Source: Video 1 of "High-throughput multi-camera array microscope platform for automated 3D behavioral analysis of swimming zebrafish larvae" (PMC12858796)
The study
The authors build a 24-camera array microscope and a 48-well plate with 45° mirrors, so each freely swimming larva is seen from the top and side at once. Larvae are wild-type (Singapore strain), 7 days post-fertilization, one per well.

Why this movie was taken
It is an edited overview of system principles, 3D skeletal tracking and swim bladder morphodynamics. It opens with a computer rendering, not live footage. Live images use 850 nm infrared transmitted light, without fluorescence. Skeletal tracking uses eight points: nostrils, both eyes, swim bladder and four along the tail. The closing section, labelled "Swim bladder morphological dynamics", has top view (left), side view (middle) and a 3D plot (right; axes in mm, colour bar for time). Orange in the views is probably the computer-segmented swim bladder. Wells are 8 × 8 mm across and 12 mm deep. Treatment, frame rate and playback speed of these clips are not stated.

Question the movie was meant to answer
How does a larva move and hold its body in three dimensions, and what can be measured of its swim bladder from two views?

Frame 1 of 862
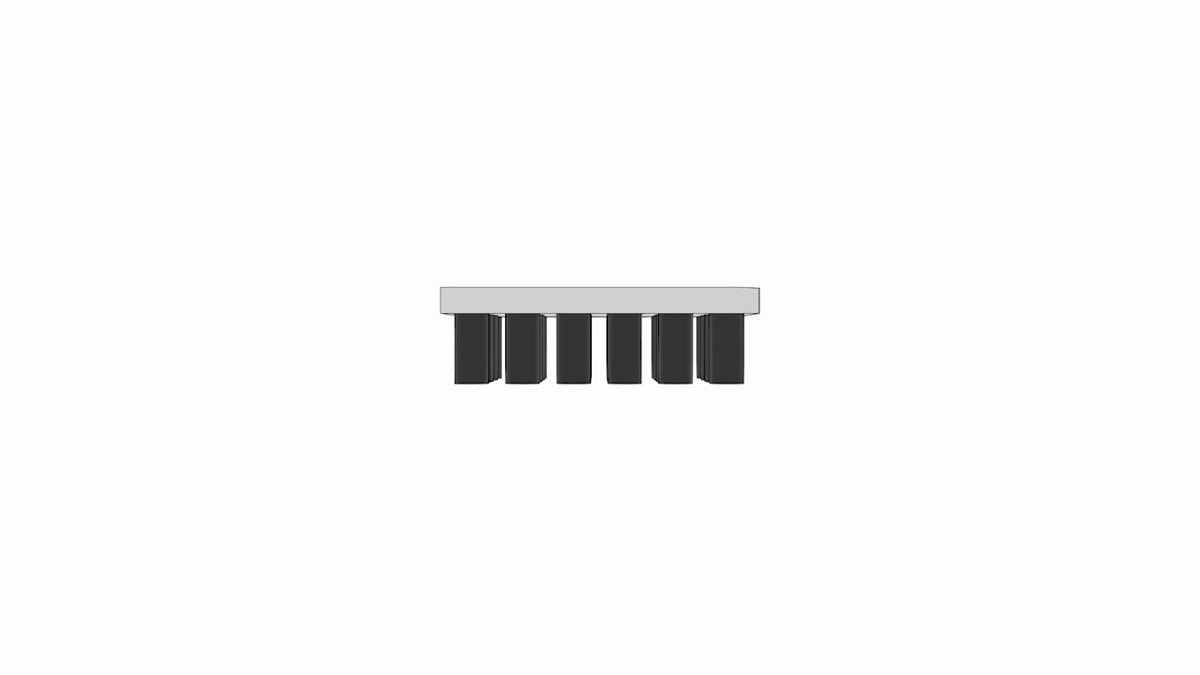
The system is a 7-day-old zebrafish larva, a free-swimming animal that must propel itself and control its depth and tilt. At this age, other work shows that larvae swim in short bouts. Hindbrain neurons recruit spinal circuits that contract the left and right trunk muscles alternately, sending bends down the tail. Inner-ear otolith organs sense tilt, and the brain corrects it through swimming, with help from the trunk and pectoral fins. The swim bladder, normally a single gas-filled chamber at this stage, offsets the weight of denser tissues. Larvae first fill it by gulping air at the surface (PMC10281257), and its gas and wall together set its volume and shape.

The experiment will follow eyes, nostrils, swim bladder and tail from above and from the side, because a top view alone hides pitch and depth. Two views also allow bladder shape to be measured in three dimensions, although volume still has to be inferred from outlines. The 850 nm light is often treated as darkness for the fish, but 4- and 5-day larvae swam away from an 860 nm source in other work (PMC6261574), so it may not be invisible to them.

No larva is present yet, so neither behaviour nor bladder state can be read. The opening rendering shows only a slab with six columns of dark blocks beneath it, probably the camera array, with further rows receding behind.

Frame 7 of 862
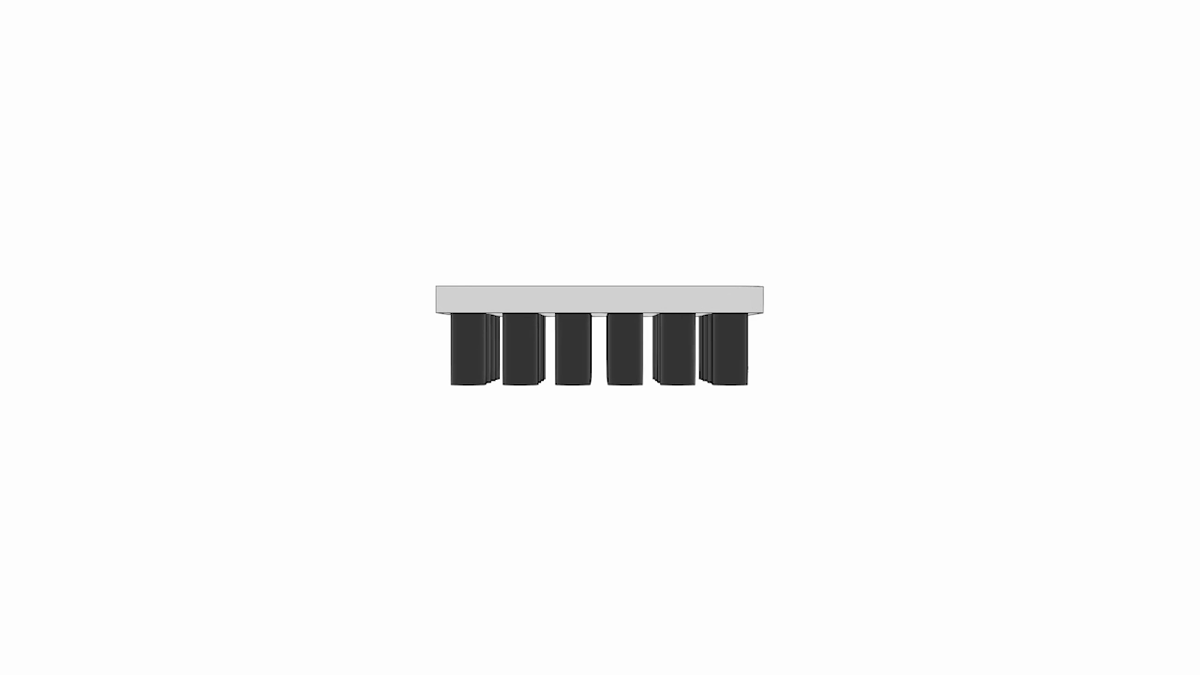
No larva has entered the scene, so its swimming, posture and swim bladder remain unobserved. The rendered array only grows slightly in view, which is a virtual camera moving closer and not a change in any animal; it carries no biological timing.

The repeated units do bear on what can later be claimed about the fish. With one larva per well, each animal's bouts can be assigned to it without identities being swapped, and neighbours cannot bump it or push water against its lateral line, the flow-sensing organs along the head and trunk. The cost is that social contact is excluded, although clear walls could still let larvae see neighbours or reflections. An 8 mm wide well is also only about two body lengths for a larva that is typically near 4 mm long at this age. Walls will therefore probably shape many of its turns and stop many of its advances.

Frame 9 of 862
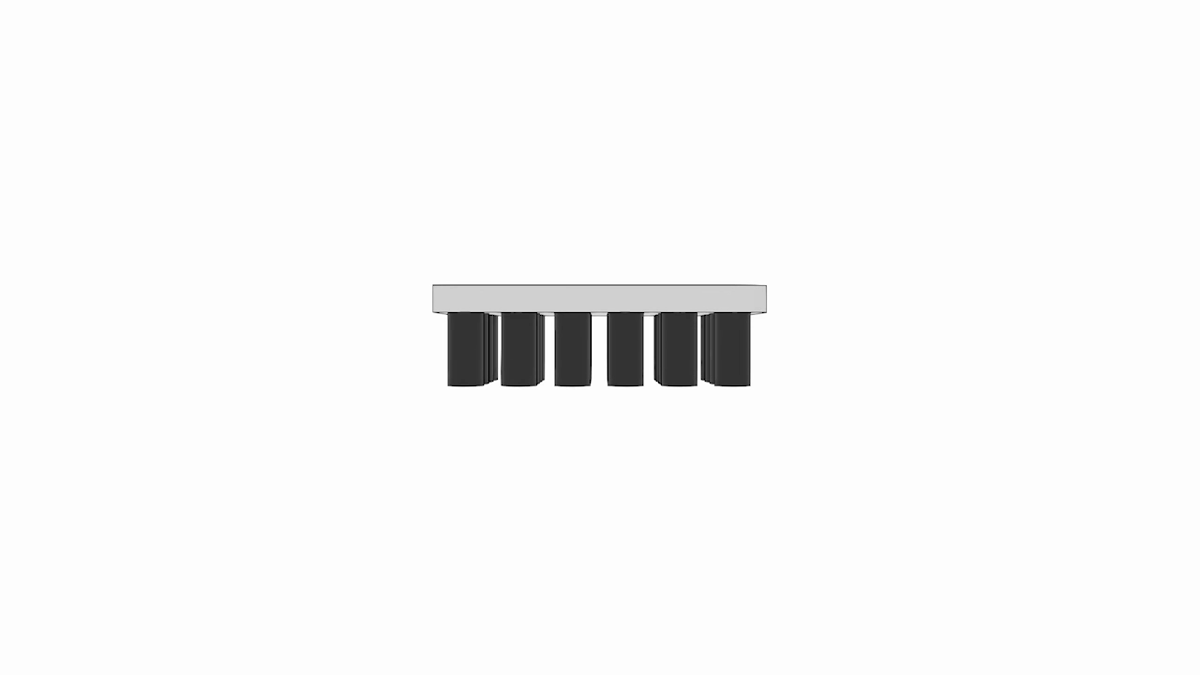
The larva is still absent, so this interval adds nothing about its swimming, posture or swim bladder. The rendered array keeps its six columns and only looms slightly larger as the virtual viewpoint approaches, so nothing here can be read as behaviour.

The array does set one demand for the live footage. In other work, larvae at this age beat their tails at tens of cycles per second during bouts lasting a few tenths of a second, while changes in swim bladder gas are usually much slower, apart from a gulp at the surface. Watching many animals at once helps to sample such brief, irregular bouts, but because the frame rate and playback speed are not stated, bout durations and tail-beat rates cannot be taken from frame counts alone.

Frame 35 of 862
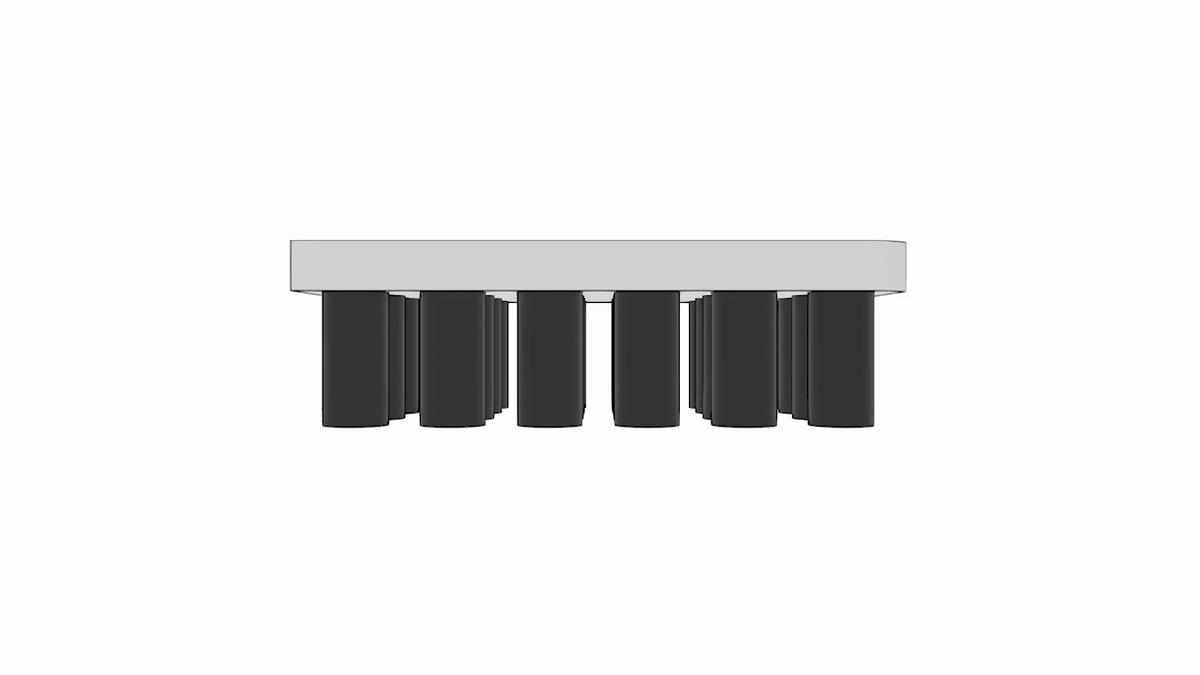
The larva is still absent, so its swimming, posture and swim bladder remain unobserved. The rendered array nearly doubles in apparent width, with the approach quickening, but this is still the virtual viewpoint moving. Six columns, with about three further rows now visible behind the front one, fit the 24 cameras, so each would serve about two of the 48 larvae.

The same geometry matters for the fish. A larva rising toward a lens can look larger, and one that pitches or rolls shows a different bladder outline, without any gain or loss of gas. The side view gives the depth and tilt needed to separate these effects from real changes in bladder shape. In transmitted infrared light, the bladder should stand out mainly because gas bends light very differently from tissue, and the eyes because their dense melanin still absorbs some of it.

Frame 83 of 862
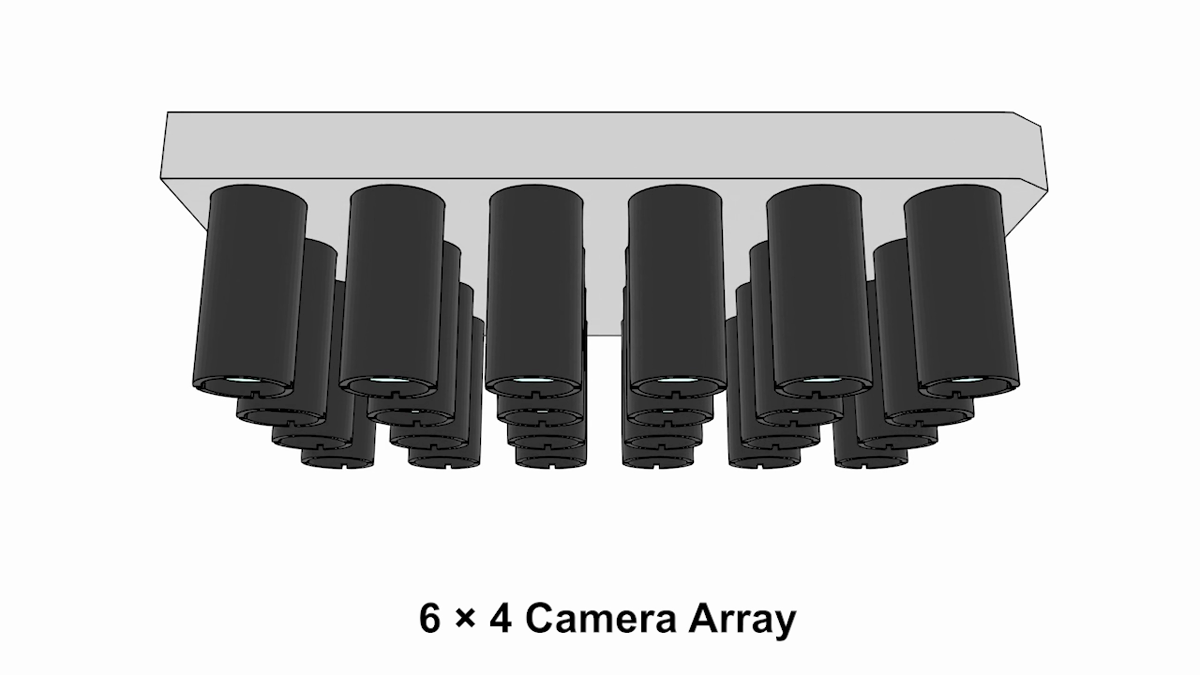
No larva has appeared, so its swimming, posture and swim bladder are still unobserved. The caption and the lenses exposed as the virtual viewpoint swings underneath confirm that the rendered cylinders are a 6 × 4 set of downward-facing cameras.

Looking down suits the larva's swimming. Its trunk muscles lie on either side of the notochord and bend the body mainly sideways, so an upright fish shows its tail wave best from above. Nose-up or nose-down tilt is best seen from the side, which the mirrors will supply. From above, the bladder lies beneath trunk tissue and pigment cells, so its outline may be partly obscured there.

Recording many larvae together would also help to separate individual differences from those due to time of day, since other work shows that larval activity follows a daily rhythm.

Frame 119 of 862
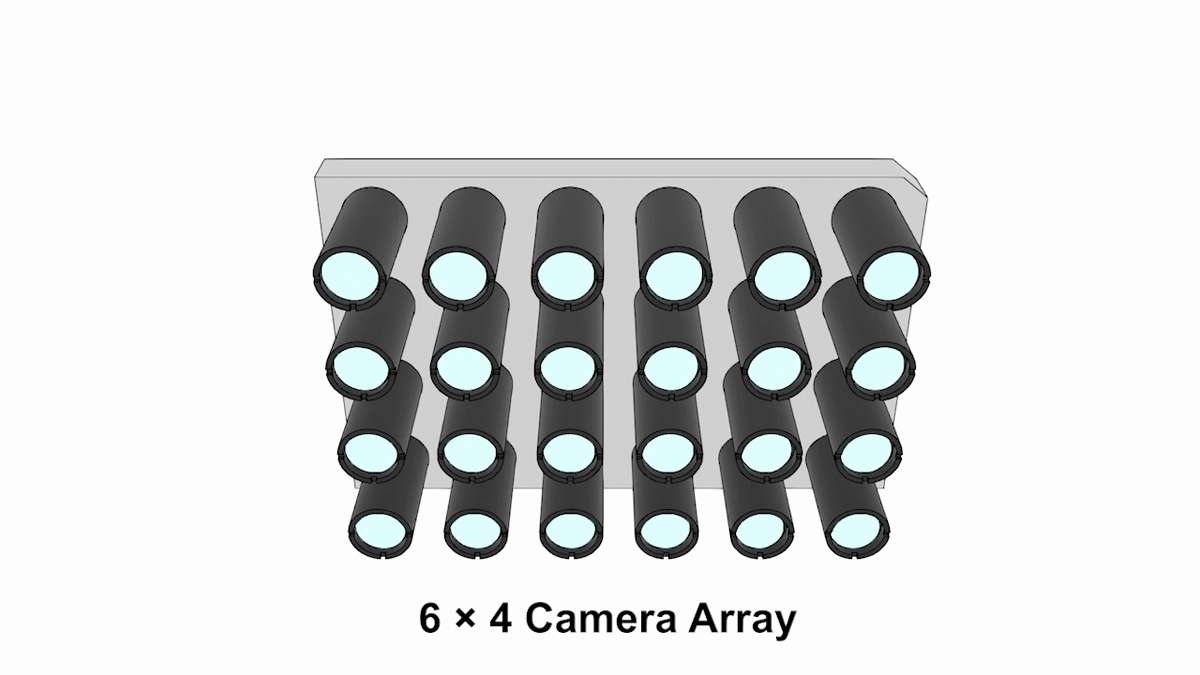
The larva is still absent, so its swimming, posture and swim bladder remain unobserved. The virtual viewpoint swings further beneath the array until all 24 lenses are visible. That confirms the count behind the earlier estimate of about two larvae per camera, but the motion has no biological timing.

Sharing a camera between wells means that a larva away from the lens axis may be seen slightly obliquely, which could resemble a small roll of its body. Paired landmarks help here: the line joining the two eyes reports roll, and the line from the head to the swim bladder reports heading and pitch. The eyes are not perfectly rigid markers, however. In other work, larvae counter-rotate their eyes when tilted, as otolith signals drive the eye muscles through brainstem neurons, so the nostrils and bladder are useful checks on head and trunk orientation.

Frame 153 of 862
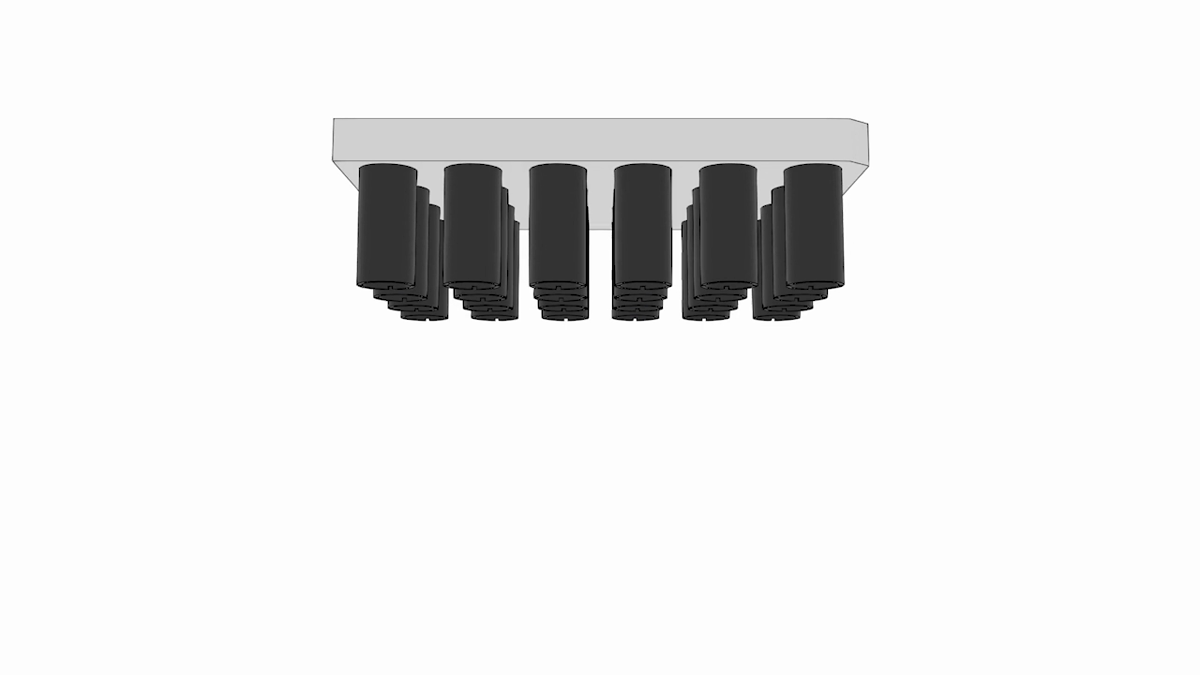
The larva is still absent, so its swimming, posture and swim bladder remain unobserved. The virtual viewpoint swings back up and retreats until the lens faces are hidden, slowly at first and then quickly. It leaves empty space below the downward-facing cameras, where the wells will probably be placed.

That space sets the larva's vertical range. A well 12 mm deep gives at most about three body lengths in which to climb, dive or reach the surface for air, and less if it is not filled to the brim. Gas in the bladder is compressed as a fish descends, but 12 mm of water adds only about 0.1% to atmospheric pressure. Depth alone should therefore shrink the bladder by roughly 0.1% in volume, probably too little to detect from outlines. Any obvious change in bladder shape later would need another cause, such as body bending, trunk muscle squeezing it, gas gain or loss, or a change in viewing angle or segmentation.

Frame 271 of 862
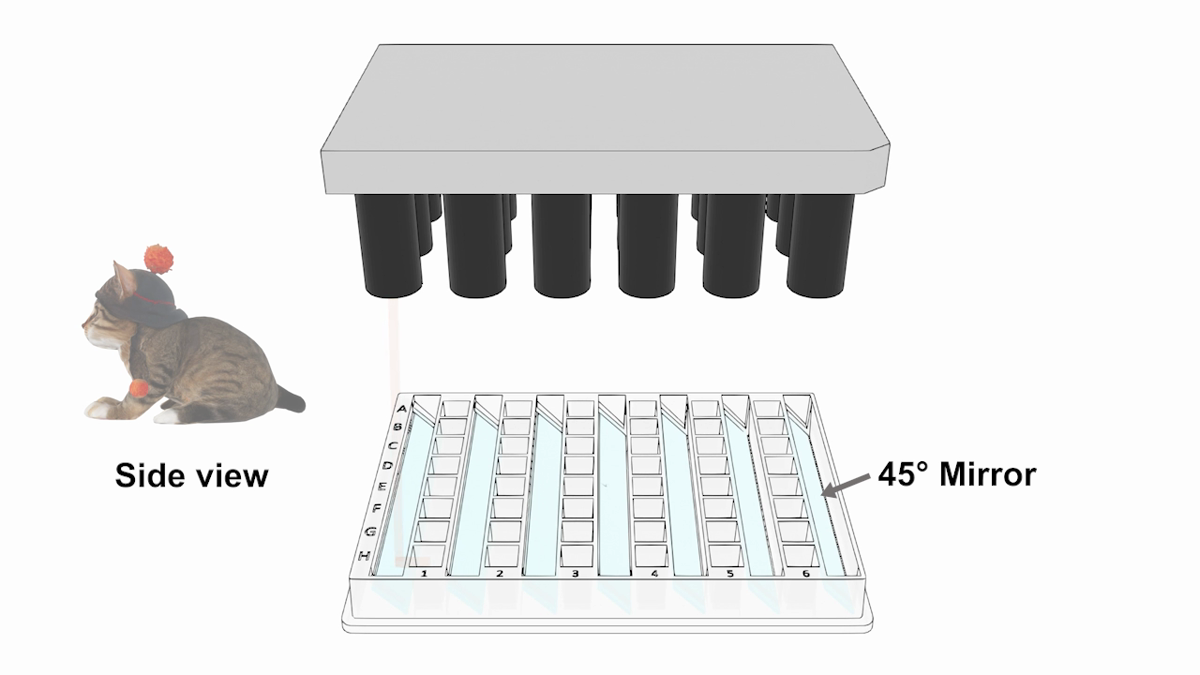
The larva is still absent, so its swimming, posture and swim bladder remain unobserved; the cat labelled "Side view" only stands in for it. The rendered plate slides in beneath the cameras and shows 8 × 6 wells between mirror strips, confirming 48 compartments. The drawn path runs from a camera to a mirror, then turns sideways into a corner well, before fading. Real image light would travel the other way, from fish to camera.

This mirror views a well from a fixed direction, while the larva chooses its own heading. A fish swimming parallel to the mirror shows its flank, revealing pitch and the bladder's length and height. One facing the mirror shows its body end-on, revealing roll and the bladder's width and height. A turn could therefore change the bladder's side outline without any change in gas.

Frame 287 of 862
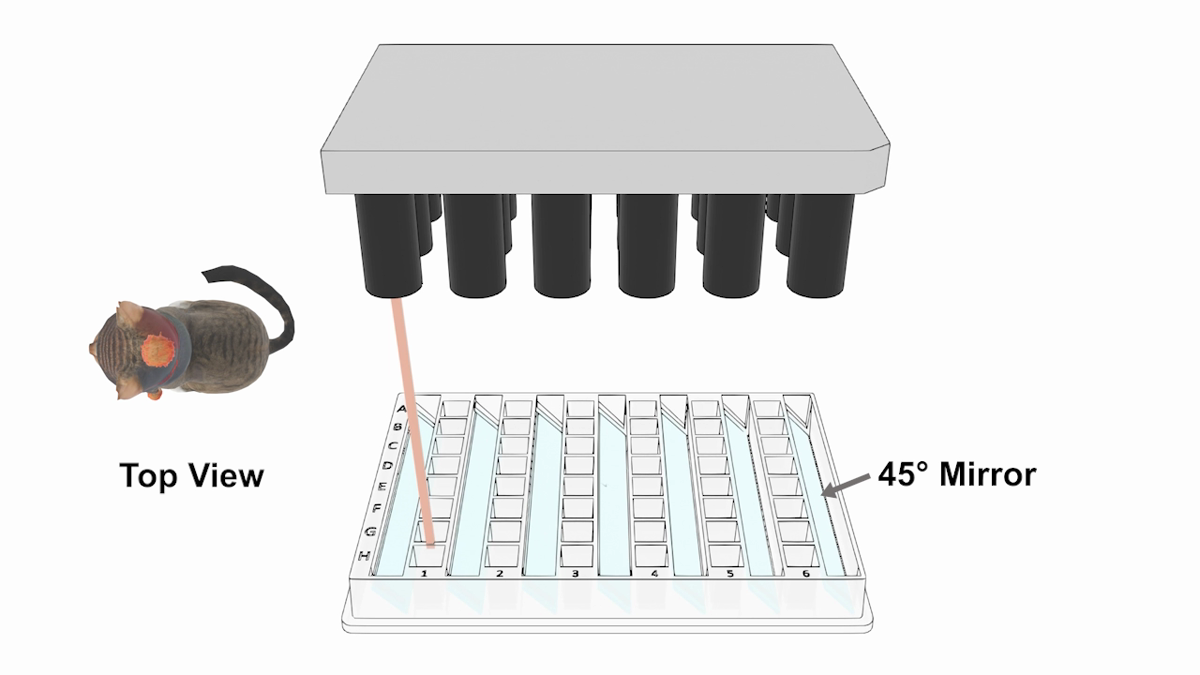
The larva is still absent, so its swimming, posture and swim bladder remain unobserved. The mirror path and side-on cat fade out before a direct path extends from the same camera into the same corner well, beside a cat labelled "Top View". This order is only explanatory, because the real views are recorded together.

The larva makes that simultaneity necessary. In other work, an escape bend driven by the Mauthner cells, paired hindbrain neurons, curls the body within about 10 ms, so views taken at different moments would combine different postures. The stand-in's tail looks short from the side but curved from above, much as a larva's sideways tail bend can be hidden in a side view. The top view should also show both eyes turning inward, which in other work marks hunting. The direct path is drawn slanted, which fits the earlier concern that some larvae are seen slightly obliquely.

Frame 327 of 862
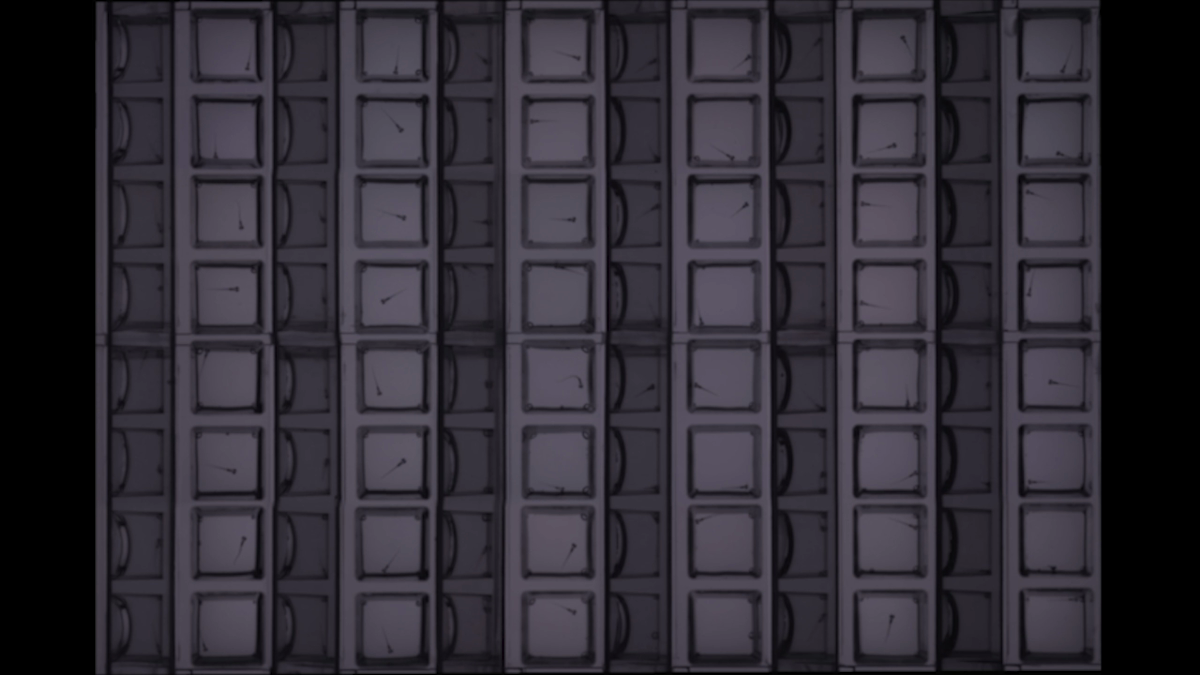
Live larvae appear for the first time, mostly with straight bodies and varied headings, one in each well where a fish can be made out. Straight trunks fit larvae resting or gliding between bouts, when left and right trunk muscles are not bending the body strongly. One larva near the middle of the plate has its tail hooked sharply to one side, probably from one-sided muscle contraction during a turn, although a still cannot separate a routine turn from an escape.

Many larvae lie near walls or corners. This could be wall preference, known in other work, but the outer 1 mm of an 8 mm well is already about 44% of its area, so chance alone would put many there.

Bodies span roughly half a well, as expected. Their heads look darkest, probably because of eye pigment, while the swim bladder is not resolved. Some mirror images show slanted bodies, hinting at tilt, but swimming cannot yet be judged without an earlier live frame.

